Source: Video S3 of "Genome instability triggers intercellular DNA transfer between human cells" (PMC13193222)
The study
The authors ask whether DNA that ends up in the cytoplasm of cultured human cells, for example after faulty mitosis, can have consequences for neighbouring cells. They are interested in thin, tube-like connections (nanotubes) between adjacent cells.

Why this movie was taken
Cells normally migrate, which makes such connections hard to follow. The authors therefore added cytochalasin D (5 µM), which blocks actin polymerisation, just before imaging. The cells are RPE-1, hTERT-immortalised diploid human retinal pigment epithelial cells. It is a single greyscale panel, apparently transmitted light (DIC), with no fluorescent marker visible. Whether mitotic inhibitors (CENP-E and Mps1) were also present is not certain. The methods give one image every 5 min with a 20x objective; the printed clock runs from 0 to 720 min. A scale bar is shown, but its length is not given in the available text.

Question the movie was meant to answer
How do cell shape, cell movement and any connections between neighbouring cells behave over time in cytochalasin D?

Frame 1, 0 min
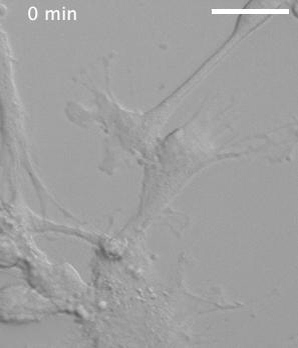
RPE-1 cells normally spread flat and crawl. Actin polymerising at the front pushes out lamellipodia, while actomyosin tension and adhesions hold the shape and pull up the rear. Neighbours that drift apart can leave membrane strands between them, but continued crawling soon stretches, breaks or hides these. Cytochalasin D caps the growing ends of actin filaments, so it should stall protrusion and weaken the cortex. Microtubules and intermediate filaments are then left to support any long processes. The experiment asks whether halting migration this way keeps neighbours and their connections in place long enough to follow.

At time zero the cells already look partly collapsed: narrow bodies taper into long arms, and branched, ragged processes stand where smooth lamellae would be expected. This probably reflects fast drug action before the first image, although RPE-1 cells can also be elongated when sparse. One thick arm links the central cells to a neighbour, and another runs from the crowded group to a granular, raised mass at the edge of a broad, flat cell. Finer strands lie nearby. Contrast here comes from thickness and refractive index, so I cannot tell whether these bridges are open tubes, touching processes or retraction fibres stuck to the dish. No rounded mitotic cell is evident.

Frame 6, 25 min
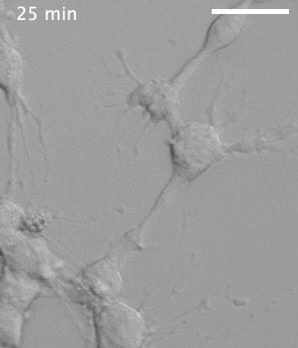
The cells are contracting rather than merely stopping. As cytochalasin D fragments the actin network, residual myosin II probably pulls it inward, while surviving adhesions pin parts of the edge. Spread margins therefore collapse into compact bodies with branching arms, the "arborisation" known from other cytochalasin-treated cells. The central cells round up, and their lamellae shrink to fine, probably retraction, fibres. The upper neighbour's body draws closer as its arm shortens.

The broad, flat "cell" of my first note was probably at least two: a seam appears by 10 min and two compact bodies follow. The granular mass belongs to the crowded group's arm, not that cell's edge. It recoils with the arm, leaving a thin thread to the nearer body from 15 min. Retraction can thus draw a contact into a strand, although its continuity and any open lumen remain unknown. The knobby surface suggests clustered blebs above a weakened cortex. The left-hand cell's long strands lose their reach to this mass, so not every link survives.

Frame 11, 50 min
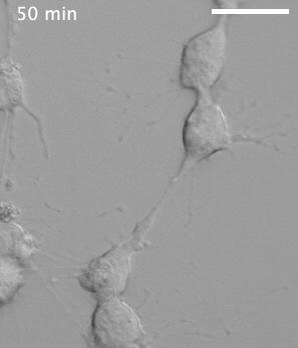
Contraction is now sorting the links: broad ones gather cells together, while others are drawn into strands or lost. The upper neighbour's body slides down its arm into the knobby mass between 25 and 40 min, and the two become one smooth body. That mass was therefore probably this cell's own contracted lobe, not a separate central cell as I implied; fusion of two cells is possible but less likely. Myosin tension pulling the body toward an anchored end could explain this, with residual blebs being reabsorbed. The lobe's side process then thins and disappears, leaving specks that may be membrane remnants still stuck at old adhesions.

A short neck still joins this cell to the round one below, and the long bridge to the lower pair persists, its swelling lengthening. The crowded group recoils from that pair, stretching their thick contact into several faint strands by about 40 min. Crawling is suppressed, but bodies still move, and whether any link is an open tube stays unresolved.

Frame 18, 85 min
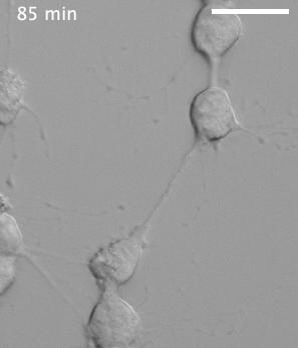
Tension is now turning broad contacts into tubes. The upper cell's body moves back along its far arm, away from the round cell below, which follows more slowly. Their short, thick neck therefore stretches into a slender, even cylinder, formed mostly by 70 min and thinner still by 85 min. The anchor below probably weakened when the lobe's side process was lost, so pull from the far end now dominates. Membrane tension would narrow the neck, and microtubules may support it. An old cytokinetic bridge is possible, but no division or midbody is seen; two lobes of a single cell also remain possible.

The long bridge thins, and its swelling shrinks into the lower pair as cytoplasm probably drains back into the body. That pair's own junction also narrows into a neck. The crowded group loses its blebs and rounds up, while its faint strands gather into fewer, straighter ones under tension. The left-hand cell instead grows rougher as its processes fade. Links survive here by remodelling, although their continuity remains untested.

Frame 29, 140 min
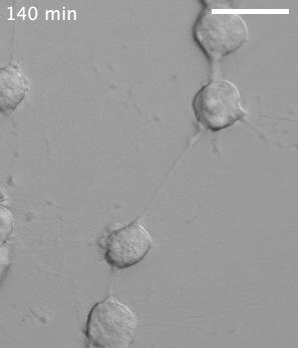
The lower pair is now the weak link in the chain. Its upper member moves toward the long bridge while the lowest cell stays nearly still, so their broad neck narrows to a clear tube by about 105-120 min and a barely visible thread by 140 min. Cytoplasm has probably drained into both bodies, leaving little more than membrane, perhaps with a few microtubules. Whether the thread is still continuous cannot be told.

The long bridge thins but keeps roughly its length, so it may transmit pull between the bodies. The round cell above also shifts toward its upper neighbour, and their neck shortens and slightly thickens. Pull from the far end therefore no longer stretches that neck, as I described at 85 min; elastic recoil or cytoplasmic return could explain the change.

The crowded group's diagonal strand fades after about 95 min, and its horizontal strand becomes very faint by 140 min as the group recoils. Bodies keep rounding, and the left-hand cell loses much of its roughness and its curved side process. Links thus differ in lifetime even with crawling suppressed.

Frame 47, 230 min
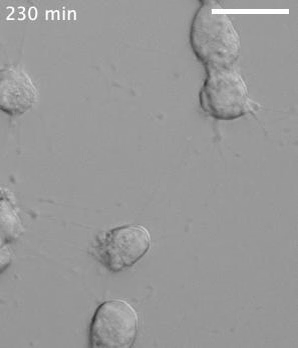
The chain now gathers at one end and comes apart at the other. The round cell moves toward its upper neighbour, whose body then bulges back. Their tube shortens into a cone by 170 min and a broad waist by about 200-215 min, as cytoplasm probably re-enters it. Thinning is therefore reversible while a substantial neck remains. A boundary between the bodies argues against complete merging, but continuity is unknown.

The same upward movement draws out the round cell's lower process, probably against a surviving adhesion, and may strain the long bridge. The bridge becomes barely detectable by 170-185 min, and its attachment corner on the cell below rounds off, consistent with lost tension; I see no clear snap. The lower pair's thread fades from view by about 150-160 min but shows again as a fine line at 210-225 min, so that link probably survives as little more than membrane.

That middle cell then develops clustered blebs on one side, mostly after 200 min, suggesting local cortical weakness or pressure. Faint strands toward the crowded group are visible again, including a diagonal one, so the fading I described at 140 min need not have meant loss; slight focus changes can hide them.

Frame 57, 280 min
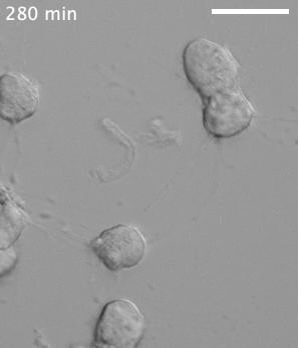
The upper pair loses the broad part of its far anchor and recoils as a unit. The upper cell's distal arm, which in the companion wider view of this field pinches down onto a cell of another cluster, is still present at 240 min, but its end is rounded at 245 min; at most a hairline stays in the gap. Both bodies then shift more slowly toward the long bridge, consistent with released tension that leaves the remaining attachments pulling. Their broad waist varies but survives, and a boundary persists, so coupling need not mean fusion. The round cell reaches its lower process, which shortens to a stub with a fine thread; its side process gathers into a point with a strand.

The middle cell reabsorbs most of its blebs, probably as local cortex recovers or pressure falls, and tapers toward the crowded group. That group draws out a matching corner, and straighter, clearer strands between them suggest tension. A faint diagonal thread along the old long bridge is visible at 270-280 min, so that link may have persisted after all. The curved tube appearing by 280 min touches no cell; it is probably floating material, not a new nanotube.

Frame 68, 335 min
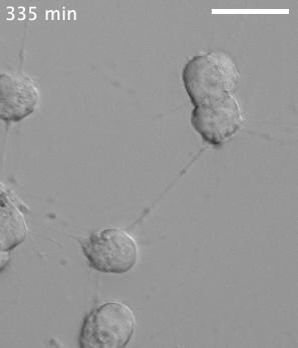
The old long bridge has survived as a thread and is now being refilled from the middle cell, so my 230-minute suggestion that it had lost its hold there now looks less likely. A faint line spans most of its path by 290-300 min. At 305-315 min the middle cell raises a small bulge where the thread meets it, and by 325-330 min that bulge has drawn out and left the body as a swelling on a straight, beaded strand. A smaller bead ahead of it runs most of one body diameter toward the upper pair between 325 and 335 min, while the swelling barely advances. Cytoplasm from the middle cell has therefore probably entered the narrow membrane tube, and the unequal speeds argue against the strand simply sliding as one piece. Tension-driven instability can bead membrane tubes (PMC7018976). Microtubule-driven transport or regrowth is possible, whereas actin-driven outgrowth is unlikely in this drug. Beads do not prove an open lumen or transport between cells.

The upper pair keeps closing up, and its lower cell gathers into a point near the strand, consistent with tension. Their boundary persists. The middle cell shifts toward the crowded group, whose corner rounds off by 335 min as their strands weaken, so that contact may be releasing. A faint strand toward the lowest cell is also visible again.

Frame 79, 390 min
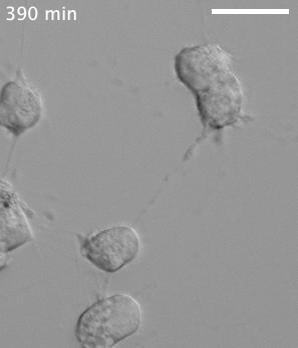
The long bridge now carries the swelling that left the middle cell most of the way to the upper pair. It covers about two-thirds of a body diameter between 335 and 355 min, nearly stalls until 380 min, then jumps closer by 390 min to become an elongated swelling on a short stalk. Trapped cytoplasm pushed or drawn along the tube, or motors on surviving microtubules, could explain this stop-and-go movement; reeling-in of the strand may contribute to the jump, since the pair's own base moves little. The rest of the strand turns faint and uneven after the jump, suggesting lost tension or a partial break, although a trace still reaches the middle cell. No delivery into the pair is seen.

The pair's lower cell pulls upward, its waist broadening on one side, while a strand above the upper cell becomes clear from about 345-355 min. In the companion wider view it ends on the cell that the upper cell pinched away from at 245 min, so that old neck probably survived as a thread and has refilled. Small processes form at the lower cell's base.

The crowded group regains a sharp corner facing the middle cell, so that contact had not released as I suggested at 335 min. The lowest cell moves closer to the middle cell, with short strands between them.

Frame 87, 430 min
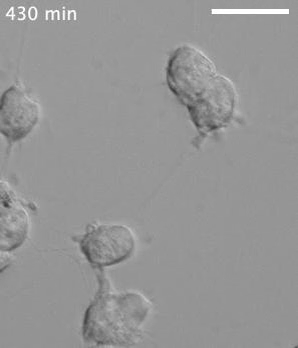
The lowest cell has reopened a broad link to the middle cell, so their contact was not as near to loss as I thought at 140 min. It shifts upward from 395 min and forms a tip aligned with the strand. Between 415 and 425 min a swollen cone rises from that tip, and by 430 min a thick neck reaches the middle cell. Cytoplasm was probably squeezed from the lowest cell into the neck, since its body deforms at the same time into a side lobe and ragged lower margin. Fresh regrowth along the old strand is possible, and an open passage remains unproven.

On the long bridge, the large swelling reaches the base of the upper pair by about 410 min and shortens there into a stub. Small beads remain nearer the middle cell until about 415 min, then a smooth, straight thread spans most of the gap, weakening my suggested partial break. The pair's outer cleft sharpens, arguing against fusion. The crowded group's corner rounds again, although faint strands persist.

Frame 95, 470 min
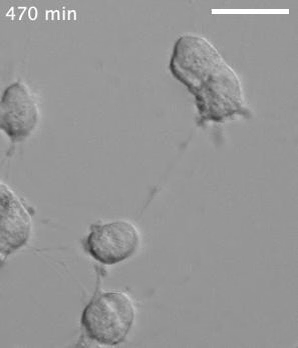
The reopened link below the middle cell was short-lived: cytoplasm probably drained back into the lowest cell. The thick neck narrows by 445-450 min, and by 455 min it leaves a lump close to the middle cell on a thin stalk; whether the lump is still joined to that cell is unclear. The lowest cell meanwhile draws its side lobe to a point, then resorbs it and rounds up between 455 and 470 min, consistent with contraction and lost edge adhesion.

The upper pair takes back most of the stub where the earlier swelling arrived: it shrinks into the pair's base between about 435 and 470 min. Material that left the middle cell as a bulge at 305-315 min was therefore probably taken up by the pair, although it may have been mainly membrane, mixed with the pair's own cytoplasm. The bridge meanwhile beads again. Two swellings are clear by 460 min, one of them just outside the middle cell, and both advance more than half a body diameter toward the upper pair by 470 min. Their spacing changes little, so the strand itself could be sliding; flow or motors remain possible.

The pair's outer cleft flattens, so its sharpening at 430 min was weak evidence against fusion. Contact has probably broadened, but an internal boundary remains. Its base squares off between short processes. Fine strands still link the crowded group toward the lower cells.

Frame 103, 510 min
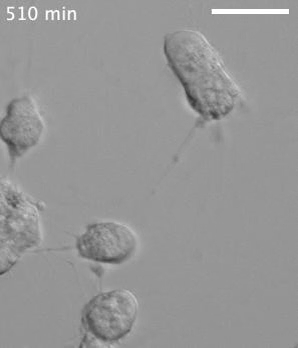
The long bridge moves contents toward the upper pair again, but in a burst rather than steadily. The swelling nearest the pair reaches its pointed base by 475-480 min, is no longer separate and has probably joined it. The second swelling advances quickly until about 485 min, then nearly stalls. The pair's base hardly moves, so its movement cannot explain the advance; flow, motors or reeling-in of the strand remain possible. By 510 min a small bead trails behind, and the section toward the middle cell is barely detectable, so attachment there is uncertain.

The upper pair smooths into one capsule as its outer cleft and side process fade. The internal boundary I called persistent is now indistinct, so fusion cannot be excluded, although a smoother upper and more granular lower half remain.

The middle cell resorbs blebs and elongates toward the crowded group, whose edge bulges closer; their strand becomes straighter and clearer, probably under tension. The left-hand cell thickens its lower process toward the group. Below, the lump remains on a thinner thread, suggesting further drainage.

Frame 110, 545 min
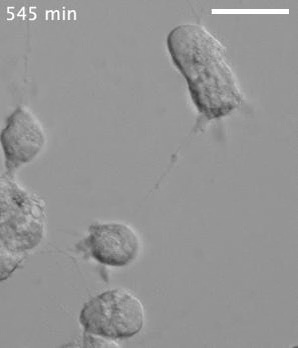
The left-hand cell is being drawn to the crowded group, converting its slender lower process into a short cone by 545 min. Its body descends and its upper end sharpens against a fine strand, visible from about 535 min, so the lower attachment is probably winning a tug-of-war. Contact is clear; a shared cytoplasm is not.

The middle cell's taut strand to the group fades after 510 min; the cell then rounds and recoils, leaving a ragged tuft on that side, and fainter, curved strands suggest slack. The lump below it now looks attached to this cell, with its thread to the lowest cell scarcely visible.

On the long bridge, both beads lie farther back toward the middle cell by about 530 min, then return toward the upper pair. Their shared reversal argues against steady one-way transport, weakening my 510-minute flow reading. Their spacing also widens and narrows by about a third, however, so the strand is not simply sliding as a rigid cord; local stretching or contents shifting within it could explain both. The thread again nearly reaches the middle cell, so that attachment probably persists. The pair squares its base and lengthens slightly toward a strand above, consistent with tension there.

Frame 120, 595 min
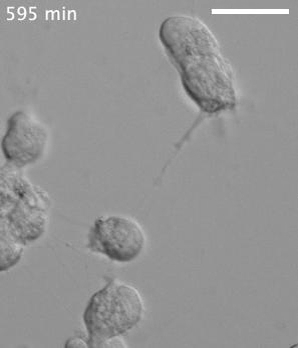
The lump left below the middle cell crosses back to the lowest cell, so this fragment of the old neck really was movable. It stays with the middle cell through 560 min, hangs in the gap near the lowest cell at 570 min and forms a stub on that cell's raised tip by 580-585 min. Tension on the remaining thread, or recoil of it, probably pulled the lump in. Because it came from the lowest cell's neck, this looks more like retrieval than delivery of one cell's contents to another.

On the long bridge, the trailing bead shifts back and forth while the leading one advances until 565 min; then the stretch next to the upper pair thickens into a tapering process that takes in the leading bead by about 580-590 min, probably as cytoplasm enters from the pair. The thread clearly reaches the middle cell at 560-570 min. The pair's waist and internal boundary become clear again, weakening my suggestion of fusion at 510 min.

The middle cell's strand to the crowded group is straight and clear again at 550-560 min, then slackens and beads, so its fading by 545 min was not a break. The left-hand cell blunts its upper end as that strand fades, and its cone becomes a broad contact with the group, consistent with the upper attachment yielding.

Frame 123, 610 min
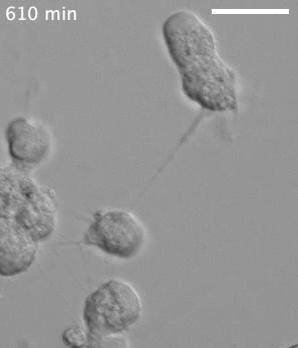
The middle cell is tightening its link to the crowded group again. Its ragged tuft gathers to a point by 600 min, the slack, beaded strand straightens, and by 610 min a clearer line runs from the cone's tip. The group's edge bulges closer over the same interval, so separation of the bodies cannot explain the tautness; the strand is probably shortening, or its slack being taken into the tip. The bead nears the tip by 605 min and is no longer distinct at 610 min. It may have merged there, but transfer from the group is not shown.

The lowest cell resorbs its raised stub after a faint link to the middle cell shows at 600 min, leaving a rounded top by 605-610 min. This supports retrieval of the old neck material.

On the long bridge, the thread clearly reaches the middle cell at 600-605 min while its swellings rearrange, so that connection persists. The upper pair deepens its waist and its lower half grows knobbier, further weakening the fusion idea.

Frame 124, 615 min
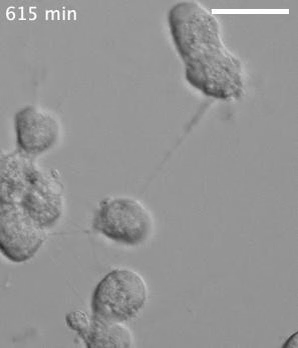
The middle cell gives up part of the cone it had just built, while its strand to the crowded group stays straight. The cone's tip blunts toward the body by 615 min, and a small bead now sits just beyond it, where a fainter strand branches downward. The group's lower lobe seems to draw into a sharper corner facing the strand, consistent with tension still acting on both ends. Probably contraction pulled cytoplasm back into the body and left a swelling at the branch point. This makes my suggestion that the bead merged into the tip less secure, and no transfer is shown. Whether the bead is still joined to the cell is unclear.

All the bodies shift together by the same amount, so the field moved; this is not migration. On the long bridge, the tapered process at the upper pair persists, and its thread still reaches nearly to the middle cell. The pair loses the sharp point at one corner of its base, probably as a small anchorage yields.

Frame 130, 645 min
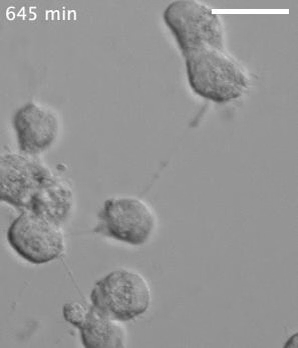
The crowded group's lower cell is being pulled toward its neighbours. It bulges outward, rounds up and gains a clear cleft from the rest of the group, mostly after 630 min. As it advances, the faint diagonal strand from its lower corner becomes shorter, straighter and clearer by 640-645 min, ending near the contact between the lowest cell and the cell beneath it. Because slack should otherwise increase as the gap narrows, the strand has probably shortened under tension; added cytoplasm or focus could also sharpen it. The middle cell draws its cone out again by 635 min and then splits it into a ragged tuft, with a fainter strand to the group.

On the long bridge, the thread spans the gap through about 635 min. The tapered process then gathers into a stalk with a swollen end, while beads form nearer the middle cell, suggesting membrane tension is dividing the contents. The faint stretch between them may have thinned rather than broken.

The upper pair deepens its waist and its lower half rounds up, again against fusion.

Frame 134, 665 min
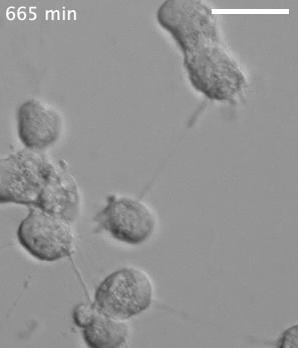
The crowded group's lower cell is probably refilling its diagonal strand. That strand thickens from a hairline into a clear, even-sided tube, mostly by 655 min, while its length changes little. Shortening, which I favoured at 645 min, is therefore a weaker explanation than cytoplasm entering from one or both ends. The cell also moves toward its neighbours, as does the small rounded body near the tube's far end, so the tube may be moving with both ends.

The middle cell seems to lose its strand to the group between 655 and 660 min: its tuft frays, and a short curved remnant appears at the group's edge, as expected after release and recoil. Earlier fading reversed, so a break is not certain.

On the long bridge, the beads draw back to the middle cell by 660 min, then a smooth thread spans the gap at 665 min, favouring thinning over breakage. From 660 min a faint strand also links the lowest cell toward a cell at the field's edge. That neighbour has been nearly stationary in the companion wider view, so the two have not just met; the strand probably spanned the gap unseen and has now become thick enough, or sharp enough, to detect.

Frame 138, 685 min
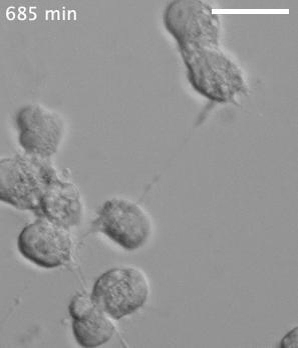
The diagonal tube is thinning again, so the filling I saw at 665 min was temporary. The crowded group's lower cell keeps it thick through 670 min, then frays at the corner where the tube inserts by 675 min. The tube is slender and faint by 685 min, although its span has shortened slightly. Cytoplasm has probably drained into one or both ends, or tension has eased.

The middle cell gathers its frayed tuft into a cone by 675-680 min, with a faint strand toward the group's lower cell that seems branched by 685 min. The link I thought lost at 660 min therefore may have survived or shifted its contact point; actin-driven regrowth is unlikely in this drug.

Below, the lowest cell draws to a point beside the cell beneath it, where a straight strand running away from them is clear from 680 min. In the companion wider view this strand ends on a cell just outside the field and was a shorter neck at 645-660 min, so the upward shift of the cell beneath has probably drawn it out. It roughly continues the line of the diagonal tube, so one strand could pass under these bodies. The lowest cell's strand toward the edge cell fades. The left-hand cell becomes two-lobed, which need not mean division. The long bridge persists, with its stalk and small beads near the middle cell.

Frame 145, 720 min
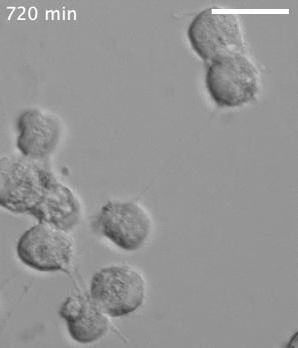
The upper pair is rearranging itself into two tightly apposed spheres, which argues further against fusion. Its lower cell pushes out a smooth lobe beside the granular remainder by 695 min, spreads into an oval at 700 min and is round by 710 min. Uneven tension in the weakened cortex probably squeezed cytoplasm, perhaps with the nucleus, sideways before pressure evened out. The upper cell moves down onto it and sharpens the cleft, while a strand beyond the upper cell suggests that a far attachment remains.

The lower cell also takes back its tapered process, which fades from about 695 min to a hairline. The beads near the middle cell vanish too, yet a faint thread still spans most of the gap at 720 min.

The crowded group's diagonal link is broad again by 695-700 min and persists, but it now shows as two parallel lines. These could be the edges of a refilled, wider tube or two strands side by side, so refilling is likely but not certain. The middle cell blunts its cone, leaving contact with the group uncertain.

Over 12 hours, then, suppressed crawling left bodies mobile but allowed some links to last. Their openness remains untested.

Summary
Cytochalasin D blocks actin assembly, so RPE-1 cells cannot sustain lamellipodia. Residual myosin probably contracts the weakened cortex while surviving adhesions and links resist. At 0 min the cells still have spread margins and long arms; by about 50 min most are collapsing into compact bodies, and by 230 min most are rounded. Retraction drew broad contacts into tubes (upper pair by 70-85 min, lower pair by 105-140 min). These tubes were not static. The upper pair's neck widened again by 200-215 min. The long bridge became barely detectable by 170-185 min, then refilled from a bulge on the middle cell (305-315 min). That bulge became a swelling which crossed to the upper pair by about 410 min, where its stub shrank into the pair's base by about 470 min. Further beads moved along the strand until about 575 min, and it thickened from the pair's side by 570-610 min. A faint thread still spanned most of its gap at 720 min. The lowest cell briefly reopened a thick neck at 430 min. Bodies kept shifting, and the left-hand cell was drawn onto the crowded group by 545-610 min. I saw no clear division or fusion.

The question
Partly. Cell shape is answered clearly: spread, branched cells at 0 min are compact by 230 min and largely round at 720 min. Movement is changed rather than abolished: no lamellipodial crawling is evident, but bodies recoil, shift and cluster (compare 470, 610 and 720 min). In the companion wider view of this field, 50 mostly isolated bodies moved a median of only about half a body diameter between 140 and 610 min. Without a matched untreated control, the reduction cannot be measured. Connections can be followed for hours; the long bridge is seen at 0, 470 and 610 min and faintly at 720 min, although it was barely visible at times. Others faded, reappeared or retracted. Transmitted light cannot show whether they are open, continuous or actin-based, or whether the swelling that crossed carried cytoplasm or DNA.

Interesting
1. Cell retraction itself made tubes, as when the upper pair's neck narrowed by 85 min. In another human RPE line, ARPE-19, nanotubes contained F-actin without microtubules and disappeared in latrunculin B (PMC3310865). The links lasting 12 hours here may therefore be a different class, such as stretched contacts or old division bridges, or rest on drug-resistant actin. Formation is fairly certain, origin is not. Test: membrane, actin, tubulin and midbody labels, imaged from before drug addition.

2. A swelling left the middle cell (305-330 min), moved in fits and starts (335-390 min) and joined the upper pair's base (410-470 min). It is the best candidate here for material passing between neighbours. Beads sometimes moved at unequal speeds (325-335 min) and sometimes reversed (530 min), so pressure-driven flow, motors and strand stretching may all contribute. Movement is clear, content and mechanism uncertain. Test: photoactivate a cytosolic protein or label DNA in one cell, mark tube membrane, and compare nocodazole with blebbistatin.

3. Cells gathered without evident crawling: the left-hand cell joined the crowded group (545-610 min), and that group's lower cell moved toward its neighbours (645-720 min). Links may pull cells together, but adhesions or recoil could contribute, so I am moderately confident. Test: cut single strands by laser and measure recoil, with and without myosin inhibition.

